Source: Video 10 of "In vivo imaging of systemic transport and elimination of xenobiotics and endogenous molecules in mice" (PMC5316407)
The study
The authors use two-photon microscopy in living, anaesthetised mice to follow fluorescent compounds through intact liver, kidney and intestine.

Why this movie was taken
It is part of the kidney work, made to compare compound kinetics between individual tubules. The exposed left kidney of a wild-type mouse was filmed at the level of the convoluted tubules. Red is TMRE, a mitochondrial membrane potential dye injected beforehand to show tissue morphology. Green is fluorescein-labelled dextran (10 kDa, 30 mg/kg), injected into the tail vein. Blue is not explained in the caption; it is presumably the nuclear dye Hoechst. Numbered white circles (1-20) appear to be the measurement regions in tubule lumina. Single panel; printed clock 0.00 to 59.24 min; scale bar 50 µm.

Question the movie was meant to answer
Where and when does the green signal appear and change after injection, and does this differ between tubules?

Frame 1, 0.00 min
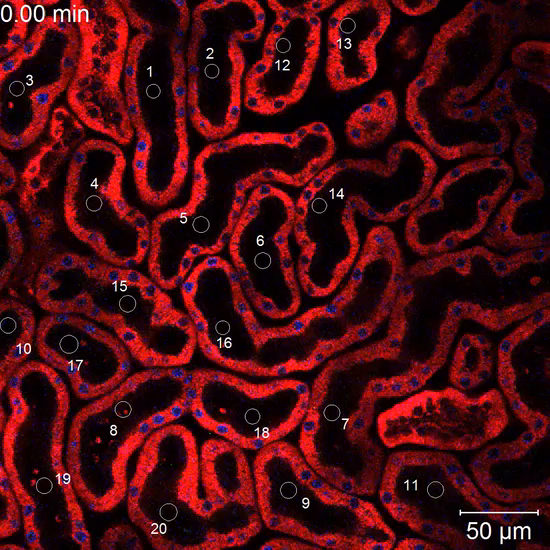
This is the living mouse kidney's outer cortex, where convoluted tubules process fluid filtered from blood by glomeruli, none of which is evident in this plane. Each tubule is a single layer of epithelial cells around a fluid-filled lumen. TMRE accumulates in their polarised mitochondria, which power sodium transport; the rounded, TMRE-poor spots carrying the presumed Hoechst signal are nuclei. Most profiles are probably proximal tubules, which recover most of the filtered water and salt and take up filtered protein by endocytosis. A few strongly TMRE-loaded profiles have scalloped dark centres crowded with small round bodies, which resemble nuclei with little Hoechst more than open lumen. They may be distal or collecting segments: in rat kidney the related dye TMRM loads those segments most (PMC8988037). The narrow dark gaps between tubules contain the peritubular capillaries.

The experiment probes filtration and flow. Dextran of 10 kDa is small enough to pass the glomerular barrier, and most of it should stay in the tubular fluid. Its arrival in each lumen should therefore reflect distance along the nephron and flow, and its concentration should rise as water is reabsorbed.

At this baseline no dextran is detectable in lumina, capillaries or cells. The wide-open lumina fit ongoing filtration, and the retained TMRE shows energised epithelium, although the tubules beyond 13 and 14 already carry weaker signal. Small TMRE-positive bodies in lumina 8, 18 and 19 are probably shed cell fragments.

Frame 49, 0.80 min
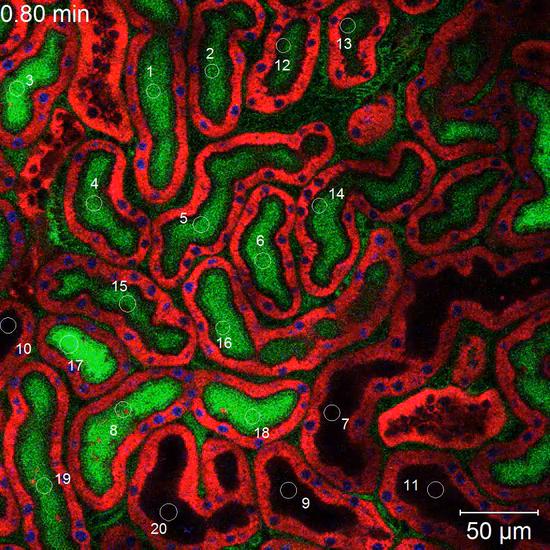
The kidney has begun filtering dextran, and a concentrated pulse is now travelling along the nephrons. Blood delivers it first: peritubular capillaries light up at 0.30 min, peak at 0.35 and lose almost half that signal by 0.40, leaving a lower plateau. The first lumina follow the capillaries within about 3 s, with 15 leading and 4, 5, 6 and 12-14 labelled at 0.35, so these segments probably lie close to their glomeruli. Dextran then reaches 2 by 0.45 min, 1, 16 and 19 by 0.50, 3, 8 and 18 by 0.60-0.65, and 17 by 0.70. The early lumina and 16 fade as later ones brighten, as expected when the injected bolus dilutes in plasma and more dilute filtrate follows its peak.

This order probably reflects distance from each glomerulus, though flow may also differ between nephrons. Lumina 7, 9, 10, 11 and 20 remain unlabelled, so they probably lie further downstream, as may the scalloped, TMRE-rich profiles.

A dark band separates dextran from TMRE-loaded cytoplasm in many filled tubules. It is probably the microvillar brush border, supporting their proximal identity. The epithelium shows no clear dextran uptake yet.

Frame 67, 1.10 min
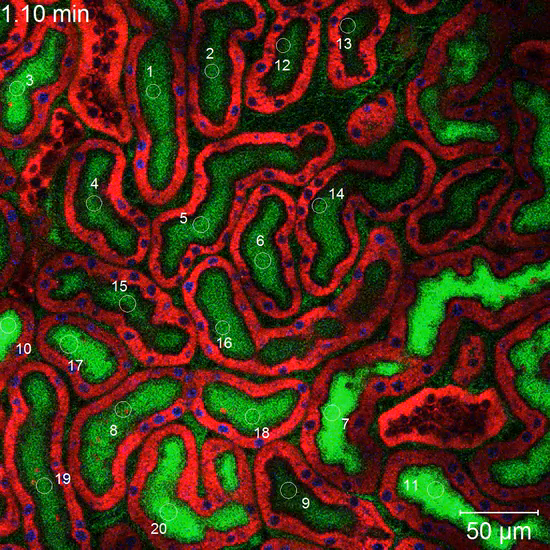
The dextran pulse has moved into the late-filling tubules, while more dilute filtrate follows it upstream. Dextran enters the long tubule beyond 7 by 0.85 min, appears in 10, 20 and 7 by 0.90, reaches 11 by 0.95-1.00, and only begins to label 9 at 1.10, about 45 s after the first lumina filled. The long tubule fills before 7, and dextran in the narrow passage between them brightens ahead of the main part of 7. Flow therefore probably runs through that passage into 7, making them one nephron.

Lumina 7, 10, 11, 17 and 20 each reach the top of the recorded signal range at their peaks, so those peaks cannot show which segment concentrated dextran most. They do show that the late segments receive a strong pulse even though the early lumina peaked lower, as water reabsorption would allow. A dark, brush-border-like rim suggests that 7, 10 and 11 are later proximal segments; the weaker TMRE around 7 and 11 lies in a generally dimmer part of the field and adds little. Meanwhile 8, 17, 18, 19 and the capillaries fade as plasma dextran falls.

The scalloped, TMRE-rich tubules still lack dextran, which strengthens the case that they lie beyond the loop of Henle. Clear cellular uptake is still absent.

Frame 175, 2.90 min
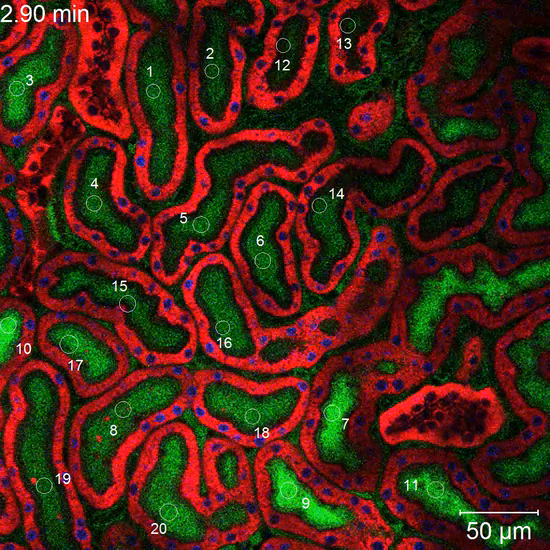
The dextran pulse is clearing through the last proximal segments, and the nephrons are settling into a slower phase set by falling plasma dextran. Lumen 9, barely labelled at 1.10 min, is full by 1.25; it and 10 then lose only about a tenth of their signal by 2.90, near the top of the recorded range. Lumina 11, 17, 20 and the long tubule beyond 7 lose roughly a third, and 7 about a fifth, fastest in the first minute.

The long tubule dims ahead of 7 and ends dimmer, which supports flow toward 7, although clipping near the peak may hide some of 7's early loss. Early lumina such as 4, 5, 6 and 14 fall more slowly than during their first fade and stay fainter than 7, 9 and 10. This gradient fits water reabsorption concentrating the retained dextran along the tubule, although some may be the lingering pulse tail.

The scalloped, TMRE-rich tubules still show no clear dextran, so it has probably not yet returned from the loop of Henle in detectable amounts. The epithelium largely keeps its TMRE and shows no obvious dextran uptake.

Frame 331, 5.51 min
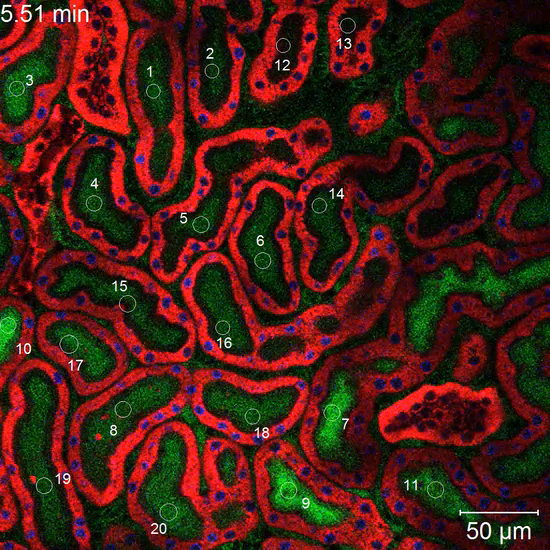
The nephrons have entered a slow washout in which tubular dextran probably follows falling plasma dextran, as clearance continues and dextran may also spread into tissue fluid. Early lumina such as 4, 5, 6 and 14 lose about a quarter to a third of their dextran, as do 11, 17, 20 and the long tubule feeding 7. Lumina 7 and 9 lose about a fifth and 10 only about a tenth, so 10 remains the brightest, and 7 and 9 still exceed the early segments. That this gradient persists minutes after the bolus favours water reabsorption concentrating dextran over a lingering pulse tail, although slower flow could contribute.

The scalloped, TMRE-rich tubules still show no clear dextran. Fluid normally reaches the distal tubule of superficial nephrons within a few minutes, so delay alone is becoming less convincing; little open lumen in this plane could also hide it.

TMRE is steady across most of the field but has slipped by about a fifth in the tubules beyond 13 and 14, an early hint of falling mitochondrial potential or dye loss there. No dextran uptake is obvious. The apparent narrowing in 1 and beyond 5 is probably a small focal shift, not contraction.

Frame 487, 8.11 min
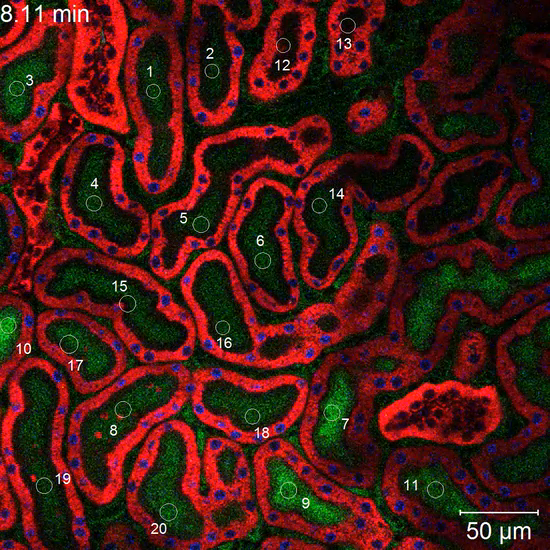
The nephrons continue their slow washout, with progressively more dilute filtrate replacing dextran along the whole proximal tubule. Early lumina such as 5, 6 and 14 and late ones such as 7, 9, 10 and 11 lose similar fractions, about a fifth to a quarter, and the long tubule feeding 7 nearly a third, gradually rather than as a new wave. The late segments therefore still hold more dextran than the early ones. A shared proportional decline fits a falling supply from plasma acting on tubules that keep reabsorbing water and concentrating what remains. Faint dextran persists between the tubules, probably in capillaries and in tissue fluid it has leaked into.

The scalloped, TMRE-rich tubules still show no clear dextran, so transit delay is an increasingly weak explanation. TMRE-positive bodies in 8 and 19 stay near the same places despite flow, so they are probably attached to the epithelium. The narrowings in 1 and beyond 5 come and go, supporting focal movement over contraction.

TMRE keeps declining in the tubules beyond 13 and 14, to about 70% of its starting level, while the tubules on the opposite side hold theirs. Presumed nuclei in that corner do not dim, so the epithelium there is probably losing potential or dye. No dextran uptake is obvious.

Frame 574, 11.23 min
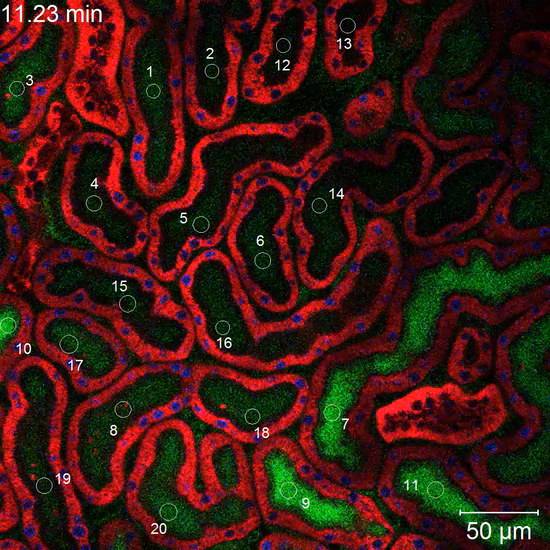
The late proximal segments regain dextran signal, which interrupts the steady washout described earlier. Between 8.11 and 11.23 min it rises by roughly a third to a half in 7, the long tubule feeding it, 9 and 11, while 10 changes little and early lumina such as 4, 5, 6 and 14 fall by about a quarter to a third. Because the early lumina show no rise, a fresh filtered pulse is unlikely. More probably, tubular flow has slowed, giving the epithelium longer to reabsorb water and concentrate the dextran left behind. Stronger reabsorption or a partial downstream hold-up could do the same; no measure of flow separates these.

Two imaging changes coincide with the start. The focus jumps between 8.44 and 8.54 min, opening the tubule beyond 16 into a continuous lumen, and scanning slows from about one frame per second to one every 2 s, later 3 s, which would bleach standing dextran less. The gradual brightening after the jump shows that focus is not the whole cause.

The scalloped tubules still lack clear dextran, and the epithelium shows no obvious uptake. TMRE falls further in the tubules beyond 13 and 14, to about 60% of its start, but stays much better preserved on the opposite side.

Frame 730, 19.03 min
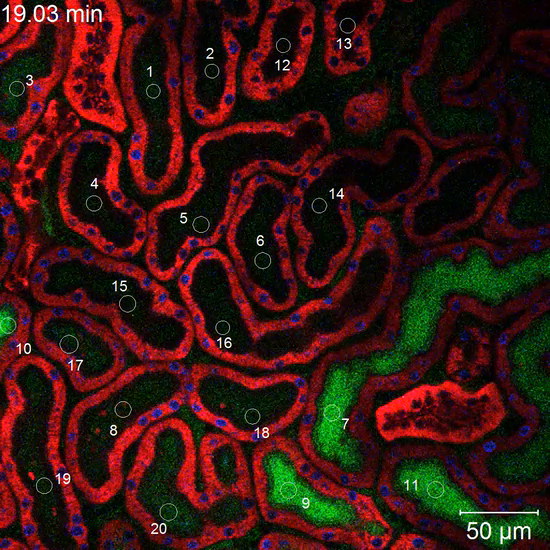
The late proximal segments are holding their concentrated dextran while the nephrons upstream keep clearing it. Lumina 7, 9 and 11, and the long tubule feeding 7, stay close to their 11.23 min levels, so their earlier rise has levelled off. Meanwhile 1, 3, 8, 17, 18 and 20 fade gradually, and early lumina such as 4, 5, 6 and 14 approach background.

With brisk, steady flow, late segments should fall as their supply falls. Their plateau therefore suggests that continued water reabsorption, probably with slow flow or partial hold-up, offsets the more dilute fluid arriving. The fading of 17 and 20 shows that not every later-filling tubule retains dextran, so flow or position along the nephron probably differs among them. A strip of dextran beside 4 persists, perhaps in tissue fluid that clears slowly. The scalloped tubules still show no clear dextran, making simple transit delay unlikely.

The epithelium is no longer evenly energised. The tubules beyond 13 and 14 now keep only about 40% of their starting TMRE, and the walls of 7 about half, whereas the opposite side keeps about 90%. Presumed nuclei in the fading corner stay as bright as at the start, which argues for depolarisation or dye loss rather than a simple loss of light.

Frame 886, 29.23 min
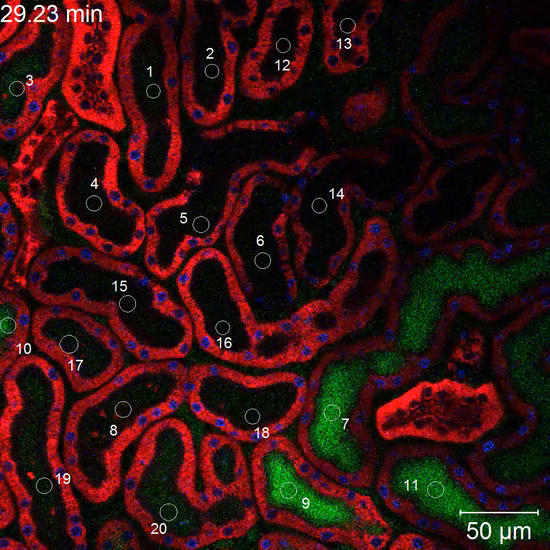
The loss of mitochondrial signal that began in the tubules beyond 13 and 14 now reaches 5, 6 and 14, and some cells there lose TMRE completely. From about 20-21 min TMRE fades in patches along the walls of 6 and 14. The wall of 5 thins by 23.08 min and shows a clear gap by 24.98, and by 29.23 the lower end of 6 has lost TMRE while presumed nuclei remain. A change of focus alone should not open a tubule wall onto the space outside it, so these cells have probably depolarised or lost dye. About a third of the epithelium in view now keeps less than half its starting TMRE, whereas the opposite side keeps about 80%. Light damage, poor local perfusion or cell injury could cause this. With so little dextran left in 5 and 6, leakage cannot be judged.

The late lumina first brighten again, 7, its feeding tubule and 11 by about a fifth between 19.03 and 21.58 min, then turn over. By 29.23, 7 and 11 have lost a third or more of that peak, the feeding tubule and 10 about half, and 9 only about a quarter. Dilution or outflow now exceeds concentration in most of them; the decline continues well beyond a second focus jump at 22.03 min. The scalloped tubules remain without clear dextran.

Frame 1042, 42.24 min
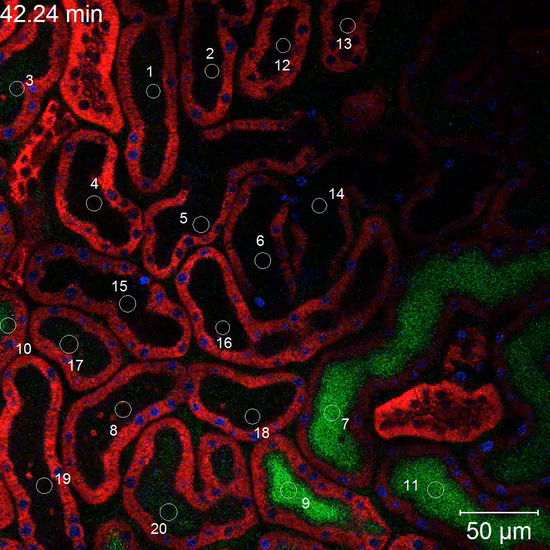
The epithelial injury deepens around 5, 6 and 14 and now looks more like cell death than dye loss alone. The isolated TMRE-positive remnant at the broken end of 5 shrinks to a speck between about 31.5 and 33.7 min. A bright presumed nucleus shows beside it from about 35 to 42.0 min, then drops out at 42.24 with a small focus shift. The walls of 14 lose much more TMRE, as do tubules beyond it. Compact, bright nuclei mark TMRE-depleted positions beside 14 and at the lower end of 6. Dying cells often condense their chromatin and take up more Hoechst, so this fits mitochondrial failure followed by death, although focus could also sharpen nuclei.

Nearly half the epithelium in view now keeps less than half its starting TMRE, including the walls of 7 and 11; tubules on the opposite side keep about 70-75%. Presumed nuclei in the corner beyond 13 and 14 have begun to dim too, so reduced light now adds to the TMRE loss there. Light damage or poor perfusion remain possible causes.

Late segments still hold dextran: 9 stays bright and 11 changes little, while 7 and its feeding tubule rise modestly to about 35 min and then fall back. Lumen 10 keeps fading. Slow flow with continued water reabsorption probably explains the retention. The scalloped tubules still show no clear dextran.

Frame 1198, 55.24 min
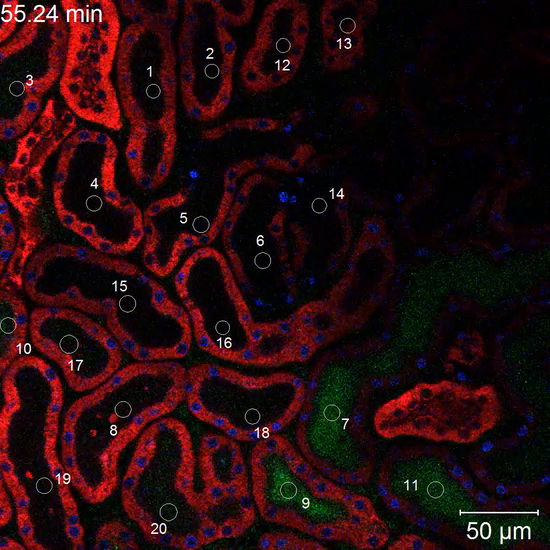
The late proximal segments finally release most of the dextran they had been holding, so renewed outflow or dilution now outpaces concentration by water reabsorption. Lumen 7, its feeding tubule, 9 and 11 fade together, most steeply between about 44.5 and 49 min and more slowly afterwards. The feeding tubule dims ahead of 7 and ends fainter, as expected if dextran-poor fluid enters from upstream, although darkening around its far end may exaggerate this. Strong TMRE in the neighbouring scalloped tubule argues against a general signal loss there. Faster flow, or relief of a partial hold-up, would fit. The walls of 7 have lost most of their TMRE, so leakage back across injured epithelium is another possibility, but dextran outside 7 falls with the lumen and shows no escape. The scalloped tubules still show no clear dextran.

The epithelial injury worsens: the walls around 6, 14 and the tubules beyond lose more TMRE. Compact, bright presumed nuclei become conspicuous beside 14 and reappear near the broken end of 5, fitting continued cell death. A focal shift could reveal some nuclei, and without a membrane-integrity marker death remains unproven. About half the epithelium in view now has less than half its starting TMRE; the tubules farthest from 14, on the opposite side, keep about two-thirds.

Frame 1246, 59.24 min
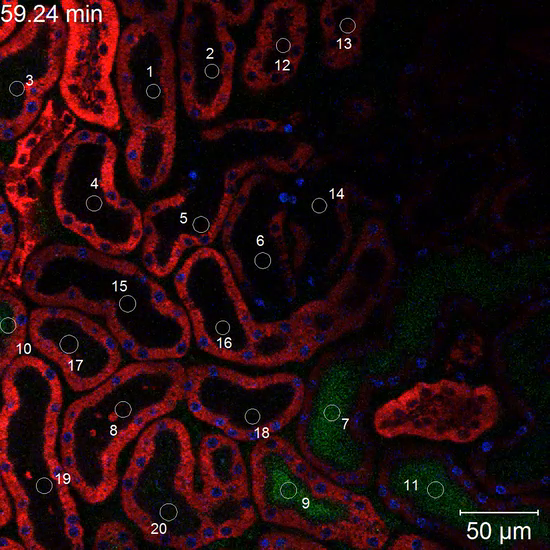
The proximal nephrons end the hour in slow washout, with the faster release of dextran now over. Lumina 7, 9 and 11 change little or dim slightly, and the tubule feeding 7 remains fainter than 7. Supply from plasma is probably very low, so this residue likely reflects slow outflow and continued water reabsorption. Early lumina such as 4, 15 and 16 are near background, so the tubules differ in both arrival time and retention.

The scalloped, TMRE-rich tubules never show clear dextran. Transit delay alone cannot readily explain an hour's absence; scant open lumen in this plane, or little flow reaching them, might.

The injured region worsens slightly: TMRE weakens further around 6, 14 and the tubules beyond, while compact presumed nuclei persist beside 14 and near the broken end of 5. The loss is graded across the field. The corner beyond 13 and 14 keeps less than a tenth of its starting TMRE, the walls of 7 about 15%, and the opposite side about two-thirds. Presumed nuclei in that corner have also dimmed by about half over the hour, so weaker light explains part of the final darkness. No obvious dextran uptake appears in the epithelium.

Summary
Convoluted tubules carry glomerular filtrate past epithelium whose TMRE-loaded mitochondria power salt and, indirectly, water reabsorption. Filtered dextran should largely stay in the lumen, so its level reflects supply, flow and water removal. At 0.00 min the lumina held none. Dextran lit the peritubular capillaries at 0.30 min and the first lumina at 0.35, then passed into later segments, with 9 full by 1.25 min. Slow, roughly proportional washout followed, probably tracking plasma clearance. Late segments 7, 9 and 11 brightened again from about 8 to 11 min, held to 19 min and peaked near 21-22 min, as expected if flow slowed while reabsorption continued. They then dimmed, and the fastest late loss came at 44.5-49 min, leaving a residue at 59.24 min. TMRE loss began within the first minutes in the tubules beyond 13 and 14 and spread across the field. From about 20 min it reached 5, 6 and 14, where a wall broke and compact presumed nuclei later appeared. By the end over half of the epithelium kept less than half its starting TMRE; the opposite side kept about two-thirds.

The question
The movie answers this clearly for timing and partly for cause. Dextran appears in lumina 4, 5, 6 and 12-15 at 0.35 min; 2 by 0.45; 1, 16 and 19 by 0.50; 3, 8 and 18 by 0.60-0.65; 17 by 0.70; 7, 10 and 20 by 0.90; 11 by 0.95-1.00; and 9 from 1.10. Early lumina fade first and approach background by 19.03 min, whereas 7, 9 and 11 remain labelled at 59.24. Tubules therefore differ in arrival and retention (compare 2.90, 11.23, 29.23 and 59.24 min). Peak intensities cannot be ranked among the brightest lumina, because their signal is clipped. Nephron position probably explains much of the order, but flow and reabsorption were not measured and focus drifts. The compound's identity rests on file matching; in the companion recording matched to the bile acid, lumina never fill like this, which supports dextran.

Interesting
Late segments 7, 9 and 11 regain dextran from about 8 min without a rise upstream. Slowed flow with continued water reabsorption is plausible; confidence is moderate because a focus jump and slower scanning coincide with the start. The companion glomerular recording, matched to dextran, also has some tubules that stay very bright for more than an hour, so long retention is not unique to this field. A second dextran pulse, or photobleaching a stretch of lumen and timing its refilling, would measure flow.

TMRE loss spreads from the tubules beyond 13 and 14 through 5, 6, 14 and 7, while presumed nuclei in the first-affected corner kept their brightness until about 29 min. This suggests depolarisation or dye loss; later dimming of those nuclei shows that weaker light also contributes. In the companion bile-acid recording, TMRE stayed within about a tenth of its start for 34 min of scanning, so the loss is not an unavoidable result of imaging. Local perfusion, light dose or injury could explain it. I am fairly sure of the loss and unsure of death or cause. Propidium iodide, perfusion imaging and lower laser exposure would test these.

The scalloped, TMRE-rich tubules never show clear dextran. Their strong TMRE fits distal or collecting segments (PMC8988037), where filtered dextran usually becomes concentrated by water removal. Their dark centres look crowded with Hoechst-poor nuclei, so there may be little open lumen in this plane, or little flow reaching them; confidence is low. Z-stacks with segment-marker staining afterwards would separate these.

